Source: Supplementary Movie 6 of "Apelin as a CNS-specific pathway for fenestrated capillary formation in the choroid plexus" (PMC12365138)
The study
The authors use zebrafish embryos and larvae to ask what signalling by the secreted peptide Apelin does in the development of brain blood vessels and of the choroid plexus, a structure in the brain ventricles that produces cerebrospinal fluid.

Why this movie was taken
It is one of a pair, a wild-type larva (Supplementary Movie 5) and an apln mutant larva (this movie), filmed to examine cerebrospinal fluid flow as a readout of choroid plexus function. Fluorescent microspheres (green, 1.75 µm, about 2000 per larva) were injected into the hindbrain ventricle at 54 hours post fertilization, and the larva was filmed at 72 hours on a fluorescence stereomicroscope. Green shows the injected microspheres; no cell or vessel marker is described. Single panel. One image every 200 ms, for about 2 min, played at 50 frames per second; 600 frames in the file, about half of them distinct. No clock is printed. Scale bar 25 µm. The paper does not identify the large bright bodies in the frames.

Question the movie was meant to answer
Do the microspheres in the hindbrain ventricle of an apln mutant larva move, and if so where and how?

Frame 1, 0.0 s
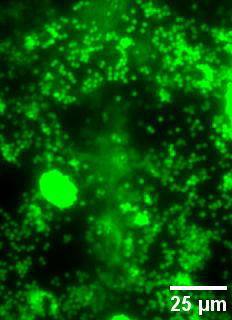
The hindbrain ventricle is a cavity filled with cerebrospinal fluid, lined by neuroepithelium and covered by a thin roof in which the choroid plexus forms. From work in other zebrafish, choroid plexus epithelium secretes fluid from the blood side into the ventricle, while motile cilia, heartbeat pulsation and body movement stir it. Secretion and stirring are separate jobs, so bead motion reports mainly on the second. Apelin normally signals to receptor-bearing cells, notably endothelium; in this apln mutant any effect on fluid could therefore be indirect, through vessels that support the plexus. The microspheres are passive tracers: free ones should drift or circulate with the fluid, whereas adherent or engulfed ones should stay put or move with their host cell or tissue.

Eighteen hours after injection, the beads remain abundant and unevenly spread, with single beads beside dense clumps and bead-poor gaps. Clumping suggests that many have aggregated, settled or stuck to the lining, though some may still be suspended. The smooth oval body, about 16 µm across, is far larger than one bead; it could be a bead-laden phagocyte, perhaps a macrophage, or a compact aggregate, and nothing here decides between them. A single frame cannot show flow, so whether the fluid is moving remains open.

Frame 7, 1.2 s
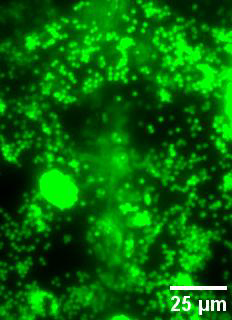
The resolved microspheres in this apln mutant ventricle are almost all being held in place, with no directed flow carrying them over this 1.2 s. Single beads, including isolated ones in the bead-poor gaps, keep the same neighbours and spacing throughout, typically to within about 0.1 µm, and the large oval body stays put. Weak flow alone does not explain this: a free 1.75 µm bead in watery fluid should wander about a micrometre in this time by Brownian motion, somewhat less near a wall. Most visible beads are therefore probably stuck to the ventricular lining, trapped in aggregates or taken up by cells, which makes the earlier idea that some are still suspended less likely for those resolved here.

Immobile beads cannot report the fluid around them, so cerebrospinal fluid could still be moving past. Any heartbeat pulsation moves the held beads by no more than about 0.1 µm, too little to judge by eye over so short a time. The midline clump looks fuller, but the whole field brightens with it, so this is not evidence of bead accumulation.

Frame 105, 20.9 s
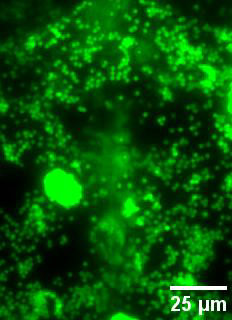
The ventricle keeps most of its microspheres in place over these 20 s, but in a strip beside the midline clumps are being carried together along one heading, toward the bead-poor gaps. Two bright clumps lying side by side merge into one by about 15 s. A smaller clump behind them travels roughly 11 µm the same way, about 0.6 µm/s, and closes up on the merged mass. Diffusion would carry a clump only 2-3 µm, and most moving beads in the strip share the heading, so weak local flow is the likeliest cause, perhaps from cilia, which in other zebrafish work drive flow near the ventricle wall (PMC12344991).

The bead pattern along the far walls and lateral patches is preserved apart from a shared shift of about 1 µm. These held beads also sway together by about 0.06 µm either way, near two cycles per second, which is probably the heartbeat moving the tissue; imaging at five images per second could disguise a rate nearer three.

The oval body moves about 1.9 µm toward the midline, some 1 µm more than the walls beside it, so it is not simply carried with the larva. The general dimming does not show bead loss.

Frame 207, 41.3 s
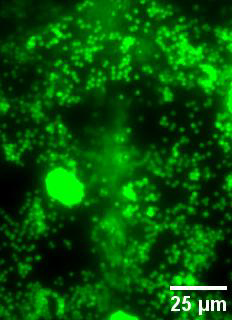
The mutant ventricle goes on carrying clumps and beads along the midline strip, while most microspheres remain held on or near the lining. The merged bright clump stretches along the midline and splits in two by about 37 s: its leading part advances about 7 µm toward the bead-poor gaps, while the rear part stays behind. Loose beads ahead of it go the same way, one group covering about 12 µm in 9 s, roughly 1.4 µm/s. Diffusion would give a clump 2-3 µm in 20 s and no common heading, so weak local flow is the likelier cause.

In the gap on the oval body's side, a small group of beads travels about 7 µm the opposite way between 22 and 28 s, then stops beside a held bead. Fluid here may therefore circulate in small local cells rather than run as one stream, though one such group is thin evidence.

The oval body shifts about 1 µm, of which the walls share roughly a third, so movement of the whole larva explains neither it nor the clumps. Short streaks beside the midline could be bead chains or beads oscillating in place, perhaps on beating cilia; this sampling cannot tell.

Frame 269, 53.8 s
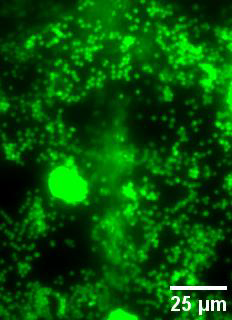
The mutant ventricle now holds the brightest midline clump, which moves less than about 1 µm in 12.5 s and has probably caught on the lining, but the fluid beside it still carries loose beads. Single beads and small groups in the midline strip move toward the bead-poor gaps at about 0.5-2 µm/s, and very few go the other way. A clump travelling up from behind reaches a held group beside the brightest clump at about 45 s and pauses against it, so held beads can trap moving ones.

Farther out, in the gap about 25 µm from the midline, loose beads begin to wheel around a small spot from about 49 s, in one rotational sense. That would fit a tiny eddy, perhaps over beating cilia, though one turn could still be chance. The lasting pattern of the lateral and far-wall patches fits adhesion.

The oval body moves about 1.6 µm, mainly toward the midline, and now touches a small clump. The walls barely shift toward the midline in that time, so the body is moving independently of the tissue around it; whether it crawls or drifts is open.

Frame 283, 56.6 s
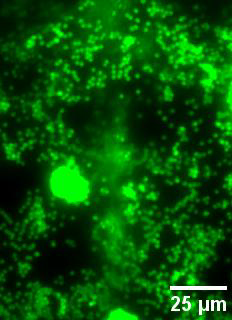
Most microspheres stay held in this mutant ventricle, while a few loose ones keep moving along set paths. Most beads in the bead-poor gaps move less than about 0.2 µm in these 2.8 s, far below the 1.7 µm expected of free 1.75 µm beads, so most gap beads are held or confined too. The exception in the lateral gap is the bead wheeling around its spot, which completes a turn of about 5 µm diameter by 56.5 s in the same sense as before. Brownian motion would not keep one sense of rotation, so a small local eddy is likelier.

The brightest midline clump and its bead string hold their positions, but a small neighbouring clump leaves the held group beside it from about 55 s, moving toward the bead-poor gaps at about 0.7 µm/s. It may be the clump that had paused there, released again.

The oval body moves a further 0.7 µm or so toward the midline while adjacent beads barely move. It may be loosely tethered and drifting; at about 0.25 µm/s, crawling would be fast for a macrophage.

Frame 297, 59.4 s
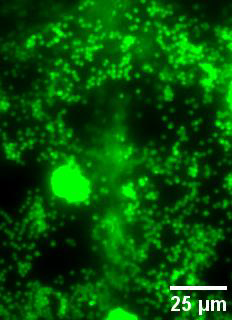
The mutant ventricle keeps the small clump beside the midline moving, by about 2.5 µm toward the bead-poor gaps at roughly 0.9 µm/s. That is more than diffusion would typically give, it repeats the earlier heading, and the brightest clump beside it holds, so weak local flow is the likeliest cause.

Two other sites show loose beads on curved paths. In the lateral gap, the wheeling bead travels another half turn in its usual sense. Beside the midline haze on the oval body's side, a bead sweeps about 6 µm along an arc toward the midline in about 2 s, several times what diffusion predicts. Both fit small eddies, which beating cilia could produce, though no cilia are labelled here. A nearby chain of single beads breaks from its straight line, so those beads were only loosely associated.

The wall patches and most gap beads keep their places, which still looks like adhesion. The oval body gains about 0.5 µm toward the midline while the walls do not, its third consecutive shift that way.

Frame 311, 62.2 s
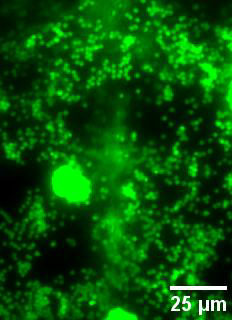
The fluid beside the midline carries loose beads faster in this mutant ventricle than in the previous few seconds. A group of about two beads moves roughly 6 µm parallel to the midline, away from the brightest clump, averaging about 2 µm/s and moving faster in the last 0.6 s. Diffusion would typically give under 2 µm.

The small clump nearer the brightest one travels about 2.5-3 µm the same way, turning and elongating, probably because its beads are loosely joined. This shared heading favours weak local flow over random nudges, perhaps driven by nearby cilia. It is not a general stream: the brightest clump, the beads beside the moving group and the wall patches hold, probably by adhesion or by sitting at another depth. In the lateral gap, the wheeling bead closes a second slow turn in about 5.5 s, again in the same sense, which supports a lasting eddy there.

The oval body gains only about 0.3 µm toward the midline, a different heading from the flow, so it is not simply riding the same current.

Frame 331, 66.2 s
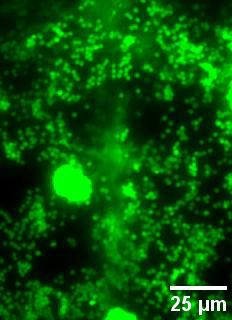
The local transport beside the midline of this mutant ventricle continues throughout these 4 s. By 65.0 s the small clump has moved roughly 4 µm farther from the brightest clump, along the midline and slightly toward it; in the next 1.2 s it gains about 1 µm more as it rounds up, so it slows from about 1.5 to 0.9 µm/s without stopping. Diffusion would probably carry a clump this size 1-2 µm in the whole interval, so the repeated heading strengthens the case for weak local flow. Cilia could drive it; nothing here shows them.

The pair ahead of it seems to have veered about 3-4 µm toward the midline and come to rest against neighbouring beads, if it is the same pair. Loose beads may thus be caught by held ones, enlarging clumps.

In the lateral gap the wheeling bead begins another turn in the same sense, more slowly. The oval body gains another 0.5 µm toward the midline from the opposite side, so shared displacement of the larva cannot explain both. The brightest clump and wall patches hold; no stream spans the ventricle.

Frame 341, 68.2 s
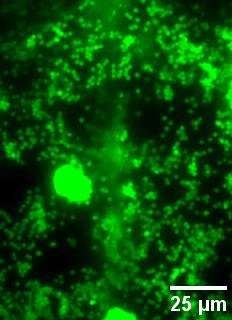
The directed transport beside the midline slows in this mutant ventricle but does not end. The small clump gains about 1.4 µm farther from the brightest clump, at about 0.9 µm/s until 67.0 s and 0.5 µm/s after, along the same heading. A step this size is within reach of diffusion on its own, but its unbroken heading since the clump set off at about 55 s makes continued weak flow likelier. It now lies beside a curved bead string, so brushing against held beads may also be slowing it.

In the gap on the oval body's side, one sparse bead moves about 4 µm toward the midline in 2 s, whereas diffusion would typically give about 1.5 µm and its neighbours hold. On the other side, one bead moves a similar distance away from the midline. Slight fluid motion probably persists at both places, in different directions, which fits small local currents better than one stream. The brightest clump and wall patches hold, which still fits adhesion. The oval body shifts by only about 0.2 µm, too little to extend the case for drift.

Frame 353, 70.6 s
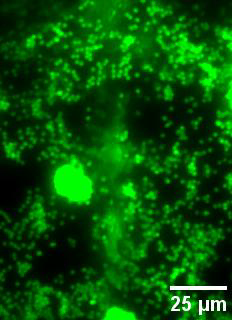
The mutant ventricle keeps moving a few loose beads locally. The small clump moves another 2 µm or so away from the brightest clump, gradually, at about 0.8 µm/s, now bearing slightly away from the midline. Diffusion would typically give a clump this size about 1 µm. The repeated main heading therefore favours weak local flow, and makes permanent capture by the curved bead string unlikely. That string has also loosened into fainter, separate beads.

Across the midline, the sparse gap bead that had been moving toward the midline gains another 3 µm in that direction and comes to rest beside a second bead, which itself hardly moves. One bead travelling while its neighbour stays suggests that the neighbour is held, rather than that both ride a broad current. Cilia might drive such motion; none is visible.

The brightest clump and wall patches hold, consistent with adhesion, and the oval body shifts only about 0.2 µm. Transport remains patchy, with no stream through the ventricle.

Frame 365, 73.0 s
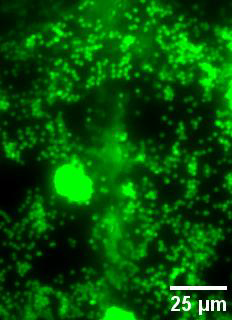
The mutant ventricle's midline transport pauses, while motion continues farther out. The small clump beside the midline moves only about 1-1.5 µm, mainly sideways away from the midline and mostly by 72.2 s, then stalls as it elongates against a faint string of beads. Diffusion could carry it that far, so this interval adds little support for flow at that spot. The contact could be loose sticking, but the previous string came apart, so capture is not established.

In the lateral gap, the wheeling bead speeds up after dwelling on one side of its path and closes a third slow turn at about 73 s, moving about 4 µm in 2 s. Diffusion would typically give about 1.5 µm, and the sense of rotation is unchanged, so a small eddy there remains the best explanation. The slow and fast parts of each turn may mark brief sticking to neighbouring beads. Most of those neighbours do not move with it.

The two beads across the midline stay together without advancing. The brightest clump and wall patches hold, and the oval body shifts only about 0.1-0.2 µm.

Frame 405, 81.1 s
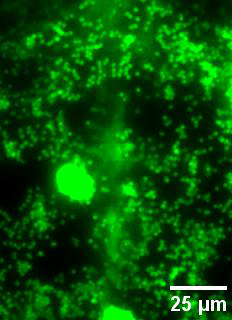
The mutant ventricle moves the small clump again, so the quiet at 73.0 s was a pause and its contact with the bead string did not hold it. The clump first resumes its heading away from the brightest clump, then turns across toward the midline at about 1.3 µm/s, and by 79 s has joined beads against the midline haze about 7 µm away. Diffusion would typically carry it about 2 µm in 8 s, so weak local flow is likelier.

Near it, beads that had been resting by the haze come loose at about 74 s, swing back toward the clump, then run forward again by about 7 µm in 2 s. Such a loop points to fluid recirculating at this spot rather than to a steady one-way stream.

In the gap across the midline, separate round beads have given way to short curved streaks that persist in place. These could be beads oscillating quickly, perhaps on cilia, or short bead chains.

The brightest clump and wall patches hold. The oval body gains about 1 µm toward the midline, against less than 0.4 µm for the walls, which supports independent drift without identifying it.

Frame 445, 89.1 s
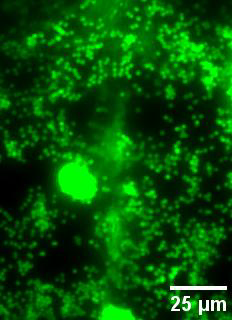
The mutant ventricle's clearest fluid motion in these 8 s is rotation, with no stream. In the lateral gap, a loose bead completes one slow turn at about 85.5 s, and a loose bead makes another in only 2.5 s, by 88 s, in the sense seen before. Beside the midline haze on the oval body's side, beads again sweep about 6 µm along the arc used earlier. Diffusion would not keep returning beads to the same paths in the same sense, so these are probably small eddies, perhaps over tufts of beating cilia.

The small clump on the midline haze comes apart. What was a compact group of beads is now mainly a short slanting chain with a separate bead beside it, mostly by 87.9 s. It was therefore only loosely joined, and weak fluid shear, diffusion or beads leaving the focal plane could each have thinned it. The streaks in the gap persist, still fitting bead chains or fast oscillation on cilia.

The oval body gains about 1.2 µm, while the brightest clump and lateral beads move roughly 0.5 µm the same way. Part of its movement is therefore shared with the tissue, but more than half is its own.

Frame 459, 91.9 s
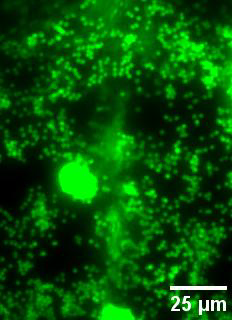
The mutant ventricle keeps one small eddy turning, while the rest of the field shows little change over these 2.8 s. In the lateral gap a loose bead goes nearly all the way round its spot at about 3 µm/s, in the same sense as every earlier turn, passing close to beads that stay put. That is well beyond the 1.7 µm typical of diffusion and is the only clear directed motion here.

The slanting chain left by the small clump on the midline haze opens into a bent row of more separate beads, mostly by 90.7 s, and then changes little. Its beads shift by only about 1-2 µm and the separate bead beside it stays put, so diffusion of loosely joined beads is enough to explain this without flow. Because several beads remain resolved, this step looks more like in-plane loosening than loss from focus, though some could have left.

The short streaks in the gap persist, still fitting bead chains or fast oscillation. The brightest clump and wall patches hold, consistent with adhesion, and the oval body's shift of about 0.2 µm is too small to add to the case for drift.

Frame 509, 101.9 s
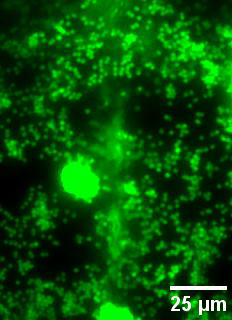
The mutant ventricle's lateral eddy makes its last visible turns, and its bead then leaves. Turns close at about 92.5 and 96.5 s, after which a bead moves out of the loop toward the midline, about 5 µm by 101.9 s. The eddy may have weakened, or may simply have lost its tracer. Beside the midline haze on the oval body's side, beads go on sweeping around the same arc, one pass taking about 7 s, so local stirring has not stopped. Most microspheres hold their pattern on the wall patches.

In the gap beside the midline, the short streaks have given way to a few separate round beads several micrometres from where the streaks lay. Their loss makes fixed bead chains less likely; blurred moving or loosely joined beads fit better.

The oval body gains about 0.8 µm toward the midline, while the small beads just ahead of it hold and the walls shift about 0.35 µm, so part of its movement is independent. The other large body, on the midline, shifts or turns the opposite way. At about 0.1 µm/s, macrophage crawling is feasible, but no clear shape change supports it, and slow drift of a loosely tethered aggregate remains possible.

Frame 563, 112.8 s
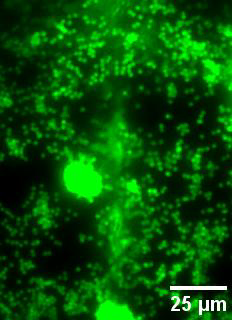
The mutant ventricle keeps its wall beads in pattern over these 11 s while they creep together by about 0.8 µm, a shift of the lining or whole larva at under 0.1 µm/s. The oval body moves about 1.3 µm, clearly more than the walls, so it still has movement of its own.

Stirring persists at a few spots. Beside the midline haze on the oval body's side, beads sweep the same short arc several more times, at intervals of about 4-5 s and in the usual sense. In the lateral gap, the bead that left the eddy travels about 5 µm toward the midline, meets a held bead and swings partly round it. Diffusion could produce one such step, but not repeated passes along one arc, so a small local eddy is likelier there.

Bead-sized knobs stand out clearly around the oval body. The clump it met earlier has been carried along with it, whereas small beads just ahead of it have not been pushed. The knobs are therefore more likely microspheres stuck to its surface than protrusions, though a phagocyte gathering beads is not excluded. The brightest clump reshapes, with a short tail of beads, which suggests loose joining.

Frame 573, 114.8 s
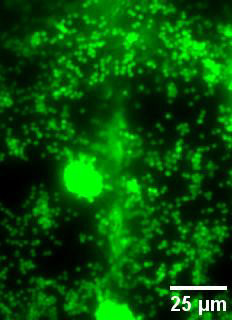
The mutant ventricle is almost still over these 2 s. Wall patches and the brightest midline clump creep only about 0.1 µm, much the pace of the preceding seconds, which fits slow drift of the lining or larva.

The exceptions are loose beads on curved paths. Beside the midline haze on the oval body's side, a bead moves about 4 µm along the arc used before, where diffusion would typically give 1.4 µm. In the gap on the small clump's side, a loose bead keeps swinging round its held neighbour in one sense. Local stirring therefore continues at small spots.

Past the brightest clump, a few beads draw into a short slanting row, mostly by 113.6 s, and then hold. The change is about 1-2 µm, within reach of diffusion, so it does not require flow. Most isolated gap beads move less than about 0.5 µm, which suggests that they are weakly stuck or close to a surface. The oval body gains only about 0.2 µm and keeps its bead-sized knobs, which leaves its identity unresolved.

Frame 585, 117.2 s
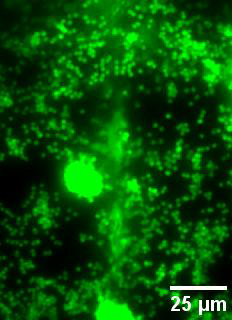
The mutant ventricle stays almost still over these 2.4 s, with one small local change beside the midline. The short slanting row of beads past the brightest clump has drawn together by 116.0 s into a compact, brighter clump, which then only tilts or elongates slightly. Its beads need move only about 1-2 µm, so diffusion and loose sticking are enough to explain this. Having loosened and regrouped here before, these beads are probably weakly joined; the extra brightness could be overlap or a bead entering focus.

Most isolated gap beads again move less than about 0.5 µm. Over the two intervals since 112.8 s, free diffusion would typically carry them about 2 µm, which strengthens the case that many are weakly held or confined near a surface. They therefore say little about flow past them. The brightest clump, wall patches and oval body hold, so this interval adds nothing to the case for drift of the oval body, and no stream appears.

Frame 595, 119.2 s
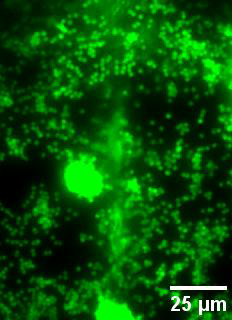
The mutant ventricle is nearly still again, with its loosely joined beads rearranging once more. A compact clump on the midline haze, probably the one that had just drawn together, loosens by about 118.8 s into a few fainter beads within about 1-2 µm. Beads coming apart or leaving focus would explain this without flow, and such quick reversal supports weak joining over firm aggregation. Just ahead of the brightest clump, one bead moves about 3 µm along the strip's usual heading, twice what diffusion typically gives, so slight fluid motion may persist there. The brightest clump, wall patches, most gap beads and oval body hold.

Over the two minutes so far, most microspheres stayed put, probably stuck to the lining. A minority moved along a midline strip with one prevailing heading, mainly in the first 80 s, or circled at small fixed spots. That suggests local stirring where loose beads could report it, but adherent beads cannot show whether fluid moved past them. Fluid secretion was not measured, and blaming the apln mutation requires the wild-type movie and more larvae.

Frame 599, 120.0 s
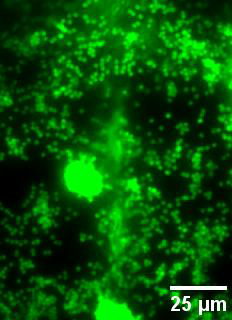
The mutant ventricle barely changes over this last 0.8 s, and no stream appears. The small group beside the brightest midline clump tilts and tightens slightly, mainly in the last 0.2 s, with its beads shifting by less than about 1 µm. Free 1.75 µm beads would typically diffuse about that far, so weakly joined beads jostling in fluid explain this without flow. The brightest clump, wall patches, oval body with its bead-sized knobs and most isolated gap beads keep their positions.

So short a stillness is weak evidence for adhesion. It neither strengthens nor weakens the two-minute picture of mostly held beads, a loose minority, earlier transport along the midline strip and small circling paths. The conclusion stands that bead motion here does not measure cerebrospinal fluid secretion.

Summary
Cerebrospinal fluid in the hindbrain ventricle is secreted partly by the choroid plexus and stirred by cilia, heartbeat and body movement in other zebrafish work (PMC4915066, PMC12344991). Injected microspheres report motion only where they are free. In this apln mutant, most beads kept their pattern for 120 s, so they are probably stuck to the lining or taken up by cells; only about 2% of tracked bead segments wandered at a rate approaching free diffusion. The held beads drifted together by about 3-4 µm and swayed by about 0.06 µm near twice per second, probably with the heartbeat.

A loose minority moved in two ways. In a strip beside the midline, beads and clumps travelled mostly one way, toward the bead-poor gaps, at roughly 0.5-2 µm/s for the first 80 s. Two bright clumps merged there, stretched and split, and the leading part went roughly 10-15 µm before it caught at about 45 s. At two small spots, loose beads circled or swept one arc repeatedly, always in the same sense. No stream crossed the ventricle. The oval body travelled about 12 µm, clearly more than its surroundings.

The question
Partly answered. Some microspheres move. One small clump went about 19 µm along the midline between 55 and 77 s with hardly a pause, and a pair covered 6 µm at about 2 µm/s by 62.2 s. In the lateral gap, a loose bead, or successive beads, made seven turns about 5 µm across between 49 and 97 s. Diffusion explains neither, so weak, localized flow is likely. Most beads hold their pattern, and adherent beads cannot report fluid passing them. The wild-type companion movie looks similar in kind: mostly held beads, loose ones on directed and curved paths early on, a 2.2 per second sway, and a slightly larger mobile share (about 3%), though its whole field drifts about 15 µm. One larva each shows no effect of losing Apelin, and neither movie measures secretion.

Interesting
1. The oval body drifts toward the midline at about 0.1 µm/s, roughly 8-9 µm beyond the shared shift. The second large body also moves beyond the shared shift, partly toward it. Independent movement is fairly certain; crawling phagocytes or drifting aggregates are guesses. A large jagged body also enters the wild-type field, so such bodies are not peculiar to the mutant. A macrophage reporter with membrane imaging would identify them.

2. The initially smooth oval body meets a bead clump by about 54 s and carries it along, while beads ahead of it stay put until reached. It ends with several bead-sized knobs. It is probably collecting beads, by stickiness or as a phagocyte; confidence is moderate that they are attached and low on the mechanism. Confocal stacks and inert-coated beads would test this.

3. The one-way strip and the small circling spots suggest local ciliary flow, since cilia drive flow near the wall and can set up vortices (PMC12344991). Confidence is moderate for flow and low for cilia. Directed motion fades after about 80 s, and fewer beads remain mobile late in both movies, perhaps because beads stick. Fast imaging of labelled cilia with freshly injected beads, with and without heartbeat arrest, would help.

